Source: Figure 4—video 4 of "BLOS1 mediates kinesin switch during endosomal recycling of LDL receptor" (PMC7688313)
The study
The authors work with mouse liver cells and the human liver cell line Hep G2. They ask how the LDL receptor, which takes up cholesterol-carrying particles, is returned to the cell surface by recycling endosomes, and what microtubule motor proteins of the kinesin family do in this.

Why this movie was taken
It belongs to a set of live recordings on KIF13A, a kinesin-3 motor. Here a Hep G2 cell expresses KIF13A-GFP (green, shows where the motor protein is) and Rab11a-Scarlet (red, a marker of recycling endosomes). Yellow means both signals overlap. It is a counterpart to recordings of cells expressing a KIF13A rigor mutant, which binds microtubules but cannot move along them. Microtubules and the cell outline are not labelled. There is one panel, recorded every 0.2 s; the printed clock runs from 00:00 to 00:58 (minutes:seconds). Scale bar 5 µm. In the last frame the bottom strip of the field is black, probably an incomplete scan.

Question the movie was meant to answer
Where are the KIF13A and Rab11a signals in a cell expressing this motor, and how, if at all, do they change position or shape over time?

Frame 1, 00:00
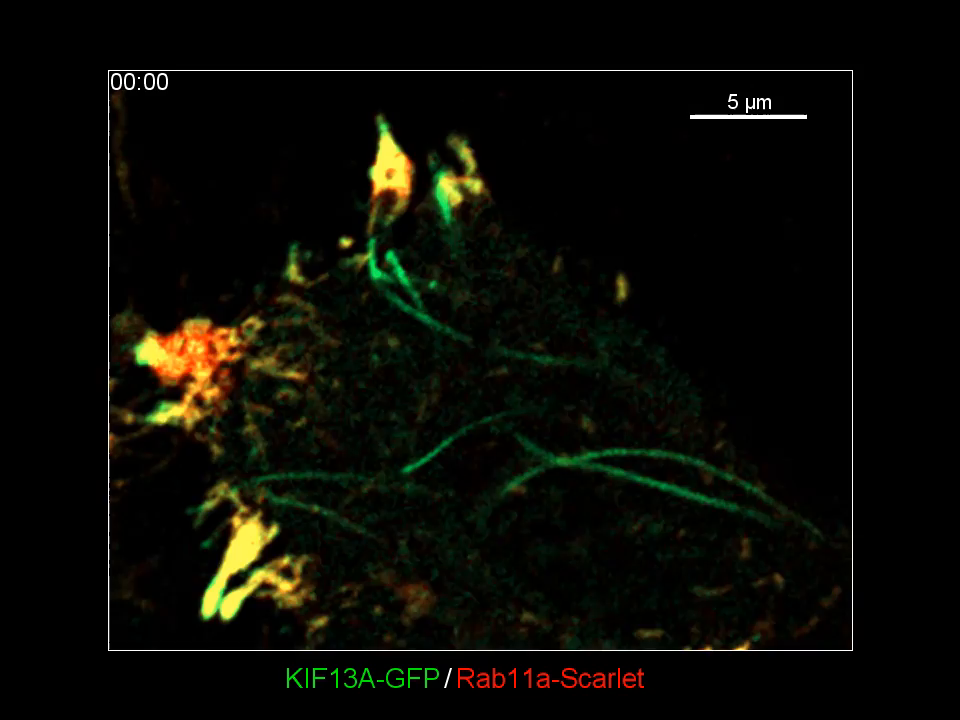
Recycling endosomes carry receptors such as the LDL receptor back to the plasma membrane after their cargo has been released. Rab11a marks these membranes. KIF13A is a plus-end-directed kinesin-3 known from other cells to bind Rab11, carry recycling endosomes outward along microtubules and draw them into tubules. The recording asks how a motor able to walk distributes itself and Rab11a membrane, for comparison with a rigor motor locked on its track.

At the start, much of the Rab11a membrane is gathered with KIF13A in a few dense, micrometre-sized accumulations. Several lie beside the edge of the hazy cytoplasmic signal, so probably at the cell margin, where many microtubule plus ends would be expected. The accumulations taper or branch into tubules, and some have KIF13A-rich tips while Rab11a dominates the neighbouring network, which suggests motors crowding at the leading end of the membrane. Smaller double-positive tubules and spots are scattered elsewhere.

KIF13A also lines long, gently curved filaments with little Rab11a. In HeLa cells, expressed KIF13A gathers in clusters near the periphery and marks long endosomal tubules (PMC6280653), so these may be Rab11a-poor tubules lying along microtubules. Microtubules coated directly by abundant motor would look alike. One frame cannot show whether any of this is moving.

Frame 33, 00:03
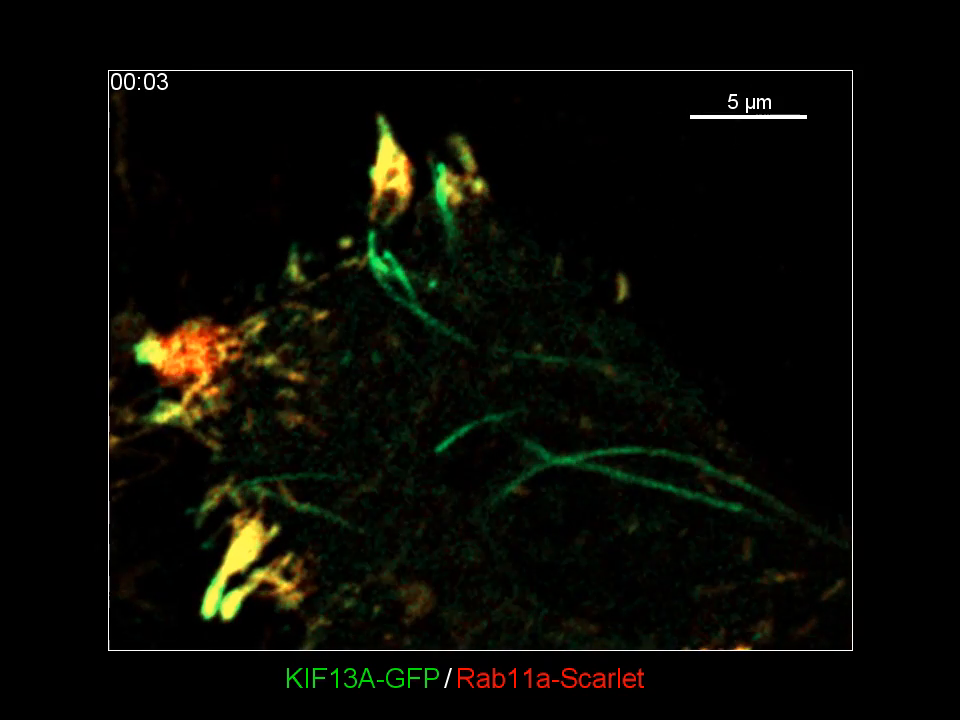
Rab11a membrane is already travelling through this cell, while the large accumulations stay put. A short tubule carrying both KIF13A and Rab11a leaves the network beside the Rab11a-rich mass and runs about 3 µm in three seconds, past the lower accumulation's filaments and into the cytoplasm. Its speed of about 1 µm/s is that of motor-driven transport. It heads away from the probable margin, so an inward motor such as dynein, or a track of the opposite polarity, may be pulling, with KIF13A on board.

In the middle of the cell, the sharp free end of one KIF13A filament holds still for about two seconds, then draws back along its own path by roughly 1.5 µm in about the last second. The opposite end does not advance to match, so the filament shortens rather than sliding as a whole. Retraction of a Rab11a-poor tubule would do this; a depolymerizing microtubule losing its motor coat would have to be unusually fast.

Near the upper margin, a thin double-positive tubule bridges a gap between two stubs. The accumulations hardly shift, including their KIF13A-rich tips, probably held where motors and membrane have reached track ends, though exchange could go unseen.

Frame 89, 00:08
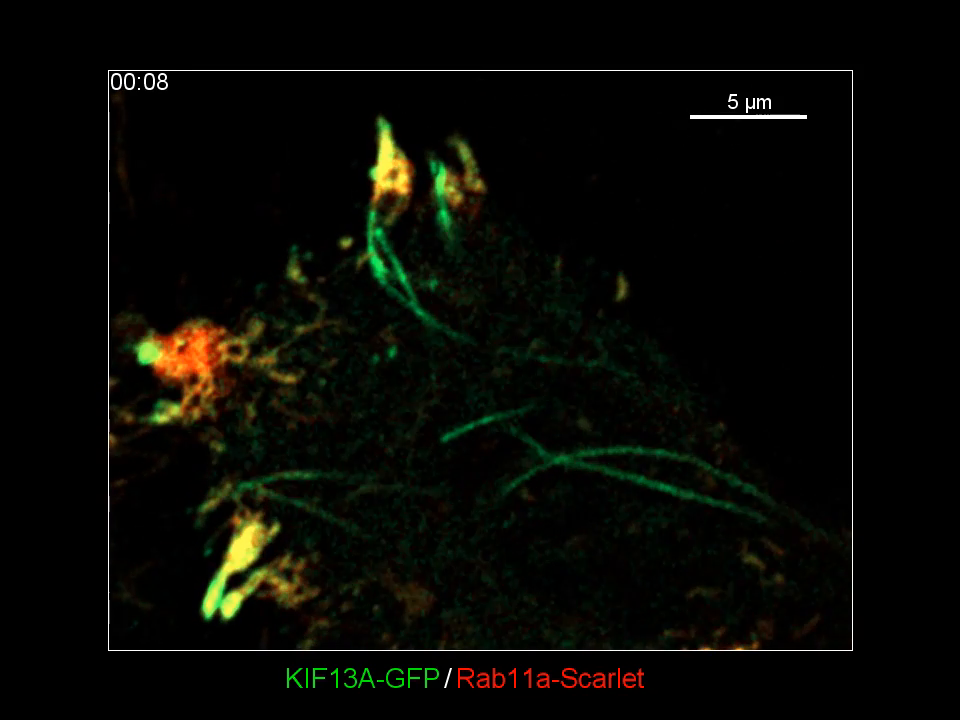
The travelling Rab11a tubule continues inward beside the lower filaments, reaching about 8 µm from its starting point by 00:08 with KIF13A still on it. A second Rab11a carrier enters the upper of these KIF13A-lined filaments and moves inward along it. The filaments therefore mark routes used by recycling endosomes, as expected if they are, or lie on, microtubules.

The mid-cell filament withdraws to about 00:03.6 at nearly 2 µm/s, its end brightening as it shortens, and then grows out again by about 0.8 µm before 00:08 while the end dims. KIF13A is gathered up and spread out again rather than shed, which favours an elastic tubule pulled back and re-extended over a microtubule losing its coat, without proving it.

Two side-by-side filaments below the uppermost accumulation lengthen toward the margin by about 1-1.3 µm in five seconds, until one closes the gap to the Rab11a mass. Tubule extension or growth of a motor-coated microtubule would fit the rate, about 0.25 µm/s.

A short KIF13A rod with little Rab11a runs nearly 3 µm toward this pair by 00:06, waits, then turns back about 1 µm after 00:08, so its movement is bidirectional. The large accumulations remain anchored.

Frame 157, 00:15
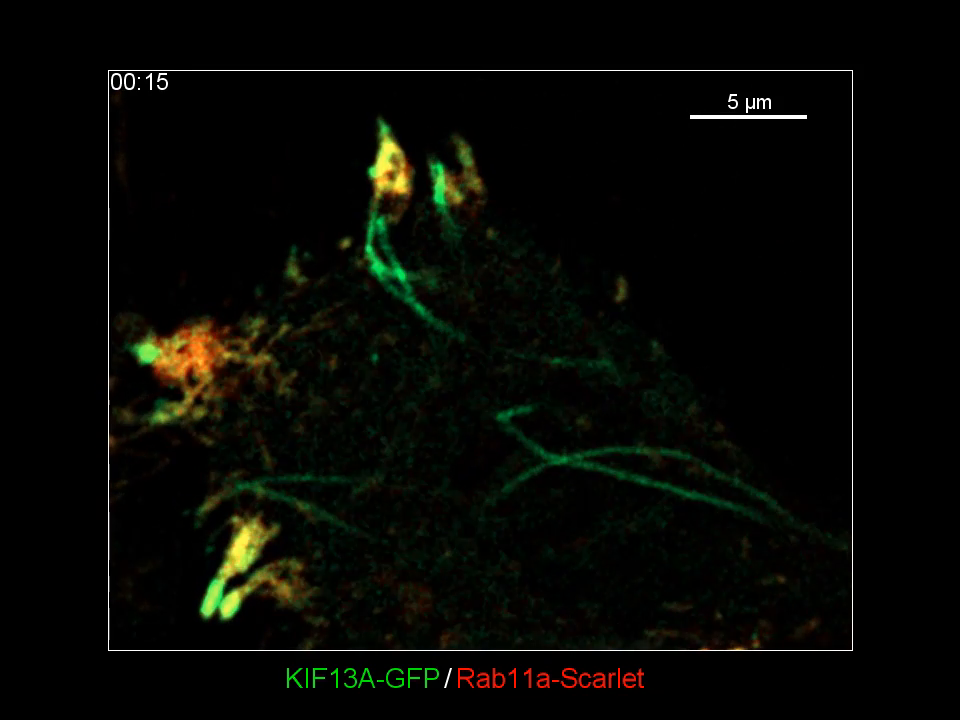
Rab11a carriers now move both ways along the same routes. One beside the lower filaments sets out from the inner cytoplasm at about 00:11 and runs roughly 4 µm back toward the lower network by 00:15, near 1 µm/s and with KIF13A on it. Another leaves the base of the filaments below the uppermost accumulation at about 00:13 and runs inward more than 3 µm at a similar speed, carrying much less KIF13A. Inward runs probably use another motor, or tracks of mixed polarity; the movie does not show which motor pulls.

The mid-cell KIF13A filament, after its partial re-extension, shortens again. Its exposed end withdraws about 1 µm by 00:11, slows, then loses about 0.8 µm more after 00:13, about 2.4 µm in all, while the opposite end stays put. Stop-and-go tubule retraction fits, as does a depolymerizing motor-coated microtubule.

The pair near the uppermost accumulation no longer lengthens clearly; the two filaments bend and shift sideways. Beside them, KIF13A on a short strand becomes concentrated into a compact rod at its outer end while the inner part dims, as outward motor walking or sliding of the strand could explain.

The accumulations and their KIF13A-rich tips remain fixed.

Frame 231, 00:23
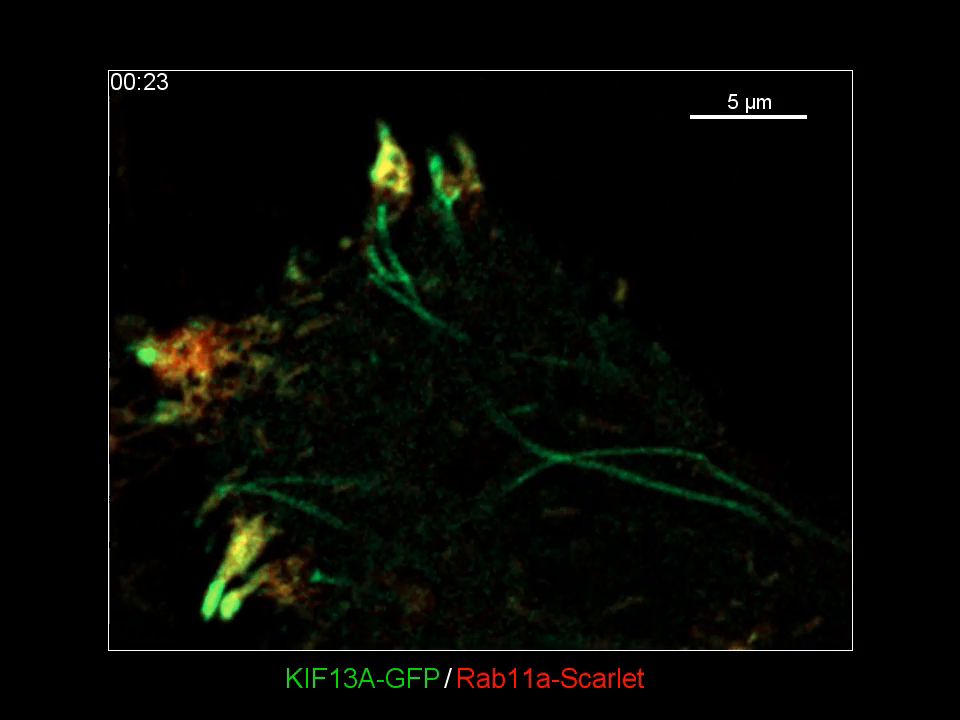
Rab11a carriers make long, directed runs here. A short double-positive tubule sets out from the cytoplasm below the second accumulation at about 00:16 and travels nearly 6 µm in a smooth arc toward the opposite margin by 00:21, averaging 1.2 µm/s. This is what outward delivery by a walking motor should look like, and KIF13A moves with the membrane, near the speed of single KIF13A motors on purified microtubules, 1.55 µm/s (PMC9364601). The carrier that was returning to the lower network instead reverses at about 00:16 and goes back inward about 4.5 µm by 00:22, so opposing motors, or a change of track, can turn one membrane around.

The KIF13A-lined filaments beneath the uppermost accumulation are coming apart. One strand that reached the Rab11a mass loses its outer stretch, ending nearly 2 µm short of it by 00:23, while its neighbour stays just beneath the mass. A third free end splays from the bundle at about 00:19. Separate tubules or motor-coated microtubules would behave this way.

In mid-cell, the hooked filament resolves into a straighter inward strand and a faint stub. A short KIF13A rod appears beside the lower Rab11a network at about 00:21, by arrival or by entering focus. The accumulations stay anchored.

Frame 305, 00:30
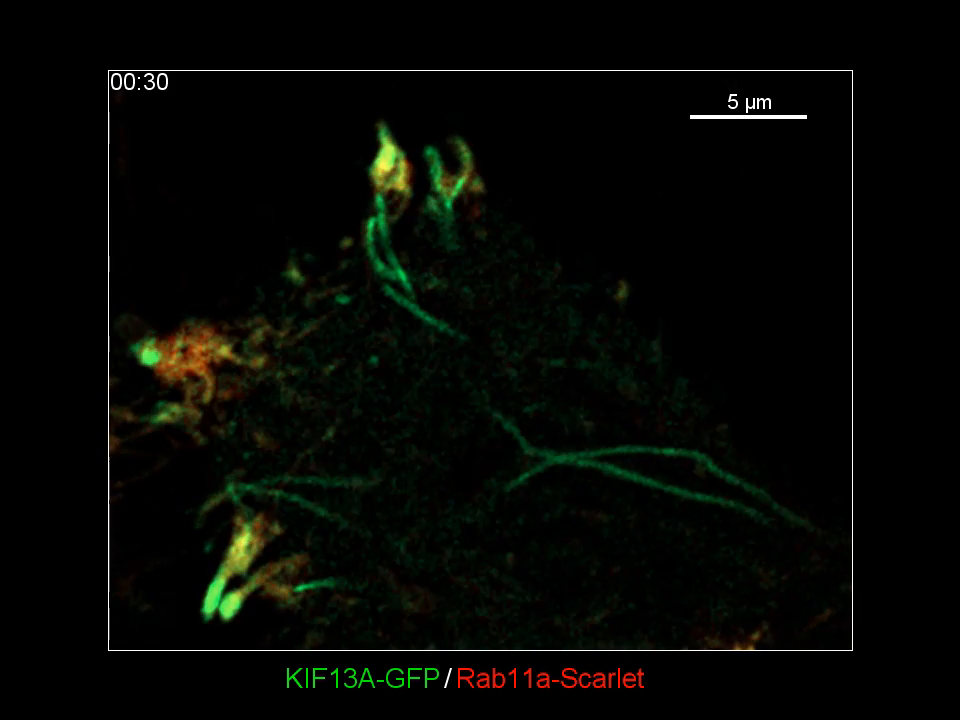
Recycling endosomes also move between accumulations. A slender tubule with Rab11a and KIF13A, already leaving the network of the large Rab11a mass, runs beneath the upper margin to the base of the filaments under the uppermost accumulation, arriving at about 00:26 at roughly 1 µm/s. The large mass thus releases membrane into the cytoplasm although its core and KIF13A-rich tip stay fixed.

KIF13A-lined ends extend and withdraw independently. Under the uppermost accumulation, the strand that had lost its outer stretch regains about 1 µm toward the Rab11a mass, while the splayed third end draws back slightly. Beside the lower Rab11a network, the short rod lengthens outward by up to 1 µm while its inner end stays put, then nearly stalls after 00:28. Extension of a Rab11a-poor tubule, growth of a motor-coated microtubule, or motor spreading along an existing track would fit.

By 00:29 a KIF13A strand links the branched filaments above the lower accumulation to its inner face, either by growing or bending toward it.

A compact KIF13A spot with little Rab11a wanders, then moves nearly 2 µm toward the upper margin between 00:26 and 00:29, at about 0.6 µm/s, and pauses; its neighbour hardly moves. Motor-driven runs on a microtubule could explain this.

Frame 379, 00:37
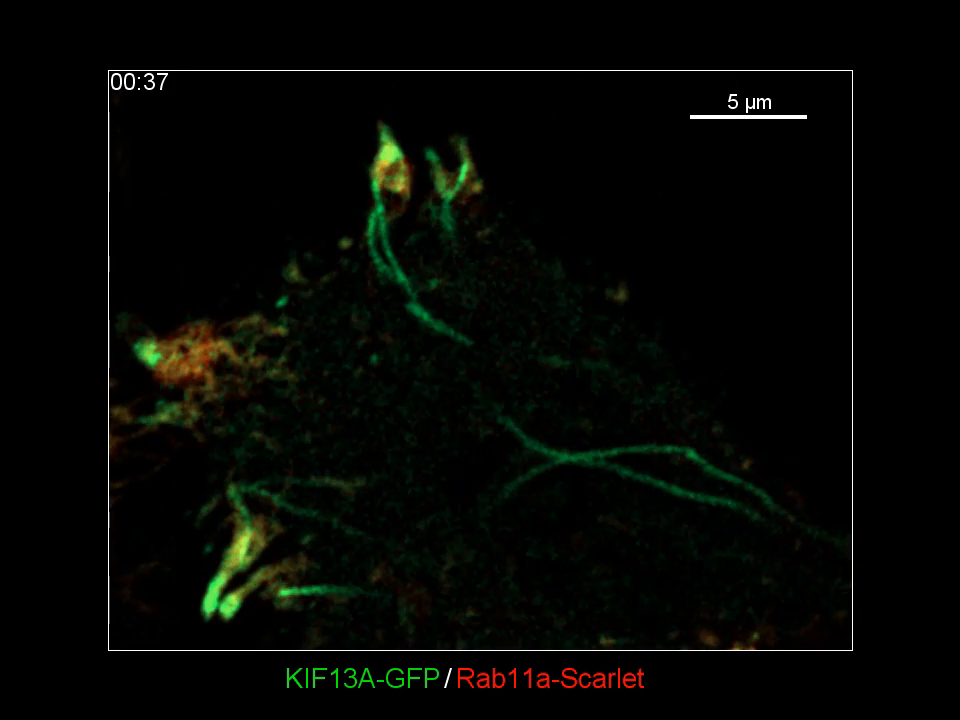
The lower KIF13A-lined filaments again serve as a route for recycling endosomes. From about 00:32 a carrier with both Rab11a and KIF13A runs from beside the large mass, over the forked strands and inward along the upper filament, covering more than 5 µm by 00:37 at about 1 µm/s. Rab11a membrane thus keeps exchanging between the marginal network and the cell interior.

KIF13A-lined ends still extend and withdraw in bursts. The splayed filament below the uppermost accumulation holds its free end until about 00:34, loses nearly 1 µm within roughly a second, then slows, as a released tubule or a shortening microtubule would. One neighbouring strand instead extends slowly along the flank of the anchored mass, bringing filament and membrane into contact.

The rod by the lower network advances by about another 0.6 µm, mostly by 00:34. Its outer end stays brightest while a faint inner tail becomes visible, probably more of the same filament entering focus or gaining motor.

The compact KIF13A spot resumes its run, covering nearly 2 µm from about 00:31 to 00:34 before creeping on toward the margin.

The mid-cell crossing point shifts more than 1 µm as the filaments bend past each other, so they are not firmly joined. The large accumulations stay anchored.

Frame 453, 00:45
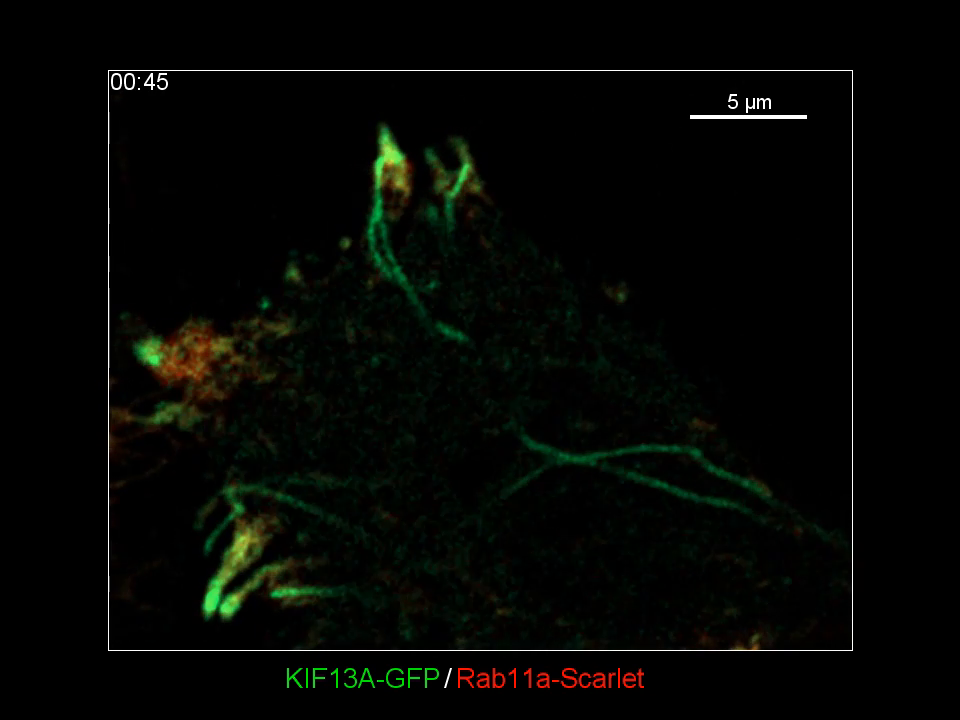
A recycling endosome now rides a KIF13A-lined filament toward an accumulation. A short tubule with Rab11a touches the inner tail of the rod at about 00:39, then slides along it to the lower network at up to about 1 µm/s, where its signal merges by about 00:42. The rod therefore coincides with a working track, and membrane can be delivered to this network, although fusion is not shown. The rod's motor-rich end itself advances about 0.5 µm.

Other carriers move at the same time. From 00:42 one follows the mid-cell filament near the opposite margin, and from about 00:40 another repeats the run from the large mass toward the filaments beneath the uppermost accumulation, over 5 µm. A third crosses the lower cytoplasm for more than 6 µm. Most carry KIF13A.

The splayed filament below the uppermost accumulation draws back about 1.3 µm, mostly after 00:42, and one mid-cell filament loses about 1 µm from its inner end. Beneath the uppermost mass, a strand becomes distinct along its flank almost to the motor-rich tip, a possible direct path for KIF13A.

By 00:40, the strand meeting the inner face of the lower accumulation gives way to one passing outside it. The compact KIF13A spot slows at the margin, and the accumulations stay anchored.

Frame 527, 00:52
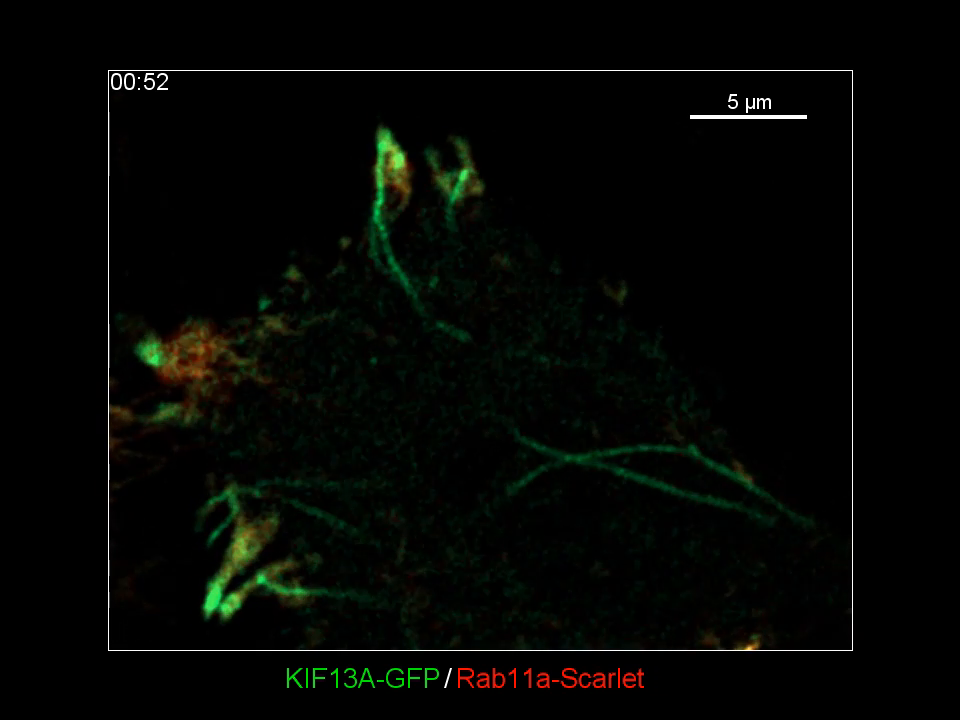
Rab11a carriers now end as well as make runs. The one following the mid-cell filament near the opposite margin stops beside it at about 00:47 and stays, so arrival near the margin can be followed by parking. Another, in the lower filament region, drifts back toward the margin and then makes a faster run of about 2 µm just after 00:50 toward the forked strands above the lower accumulation.

The rod by the lower network meets Rab11a membrane. Its motor-rich outer end moves about 0.8 µm, mainly between 00:47 and 00:50, while turning toward the neighbouring double-positive tubule, then lies against it and holds. Extension and bending of a tubule or motor-coated microtubule would do this, as would motor-driven pulling of the two together; a chance overlap cannot be excluded.

In the uppermost accumulation, KIF13A becomes concentrated in a second spot from about 00:49, beside the strand on its flank. Motor can therefore redistribute inside a mass that stays anchored, perhaps by walking in along that strand. Below it, the outer part of the left-hand strand fades, leaving one continuous filament and a short stub.

The mid-cell filaments separate into a cleaner crossing, again arguing against a firm junction.

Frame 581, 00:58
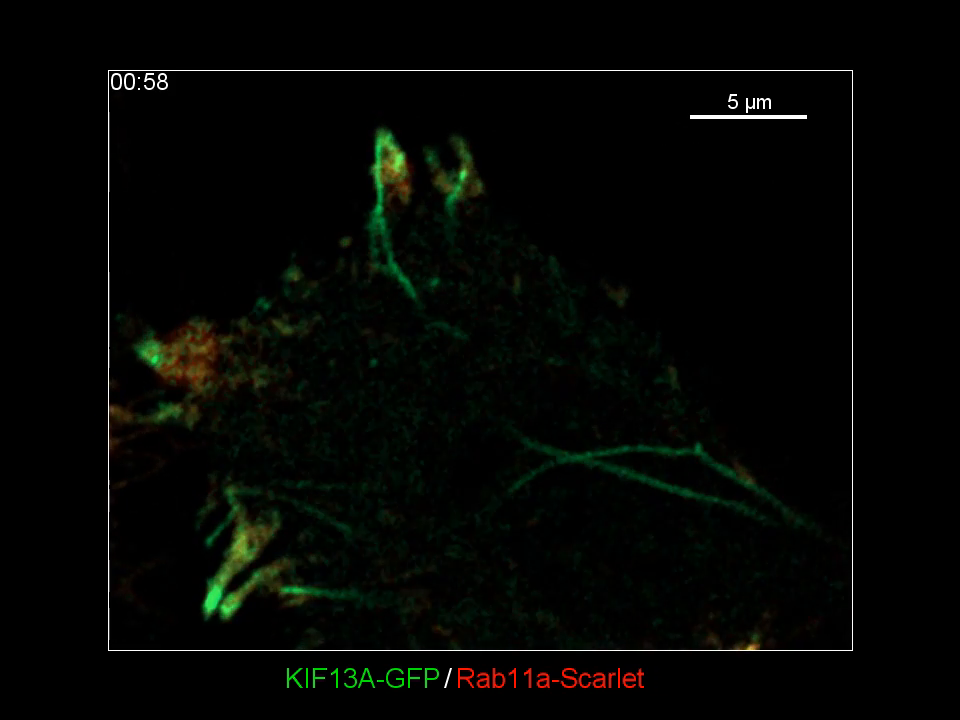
Long-range Rab11a transport continues to the end. From about 00:54 to 00:58 a carrier with Rab11a and KIF13A crosses the cytoplasm beneath the mid-cell filaments away from the lower network, covering nearly 5 µm at about 1.5 µm/s. Another runs the other way, toward the lower filaments, after 00:55. The carrier parked near the opposite margin does not move.

The contact between the KIF13A rod and Rab11a membrane in the lower network breaks. From about 00:53 to 00:56 the motor-rich outer end withdraws roughly 1 µm from the double-positive tubule, and the bent rod straightens while the tubule stays in place, so the two were not stably coupled. A tubule springing back or a microtubule losing its bent outer stretch could do this. Because KIF13A stays bright at the receding end, steady outward walking alone does not explain it.

In mid-cell, the filaments keep their crossing while one kink sharpens into a small spur, and a small double-positive tubule becomes distinct near the opposite margin by about 00:56, probably by arrival or focus change.

Throughout the minute, Rab11a carriers shuttle in both directions around anchored, motor-rich accumulations. Runs toward and away from the margin are both seen, so the net flow is unknown.

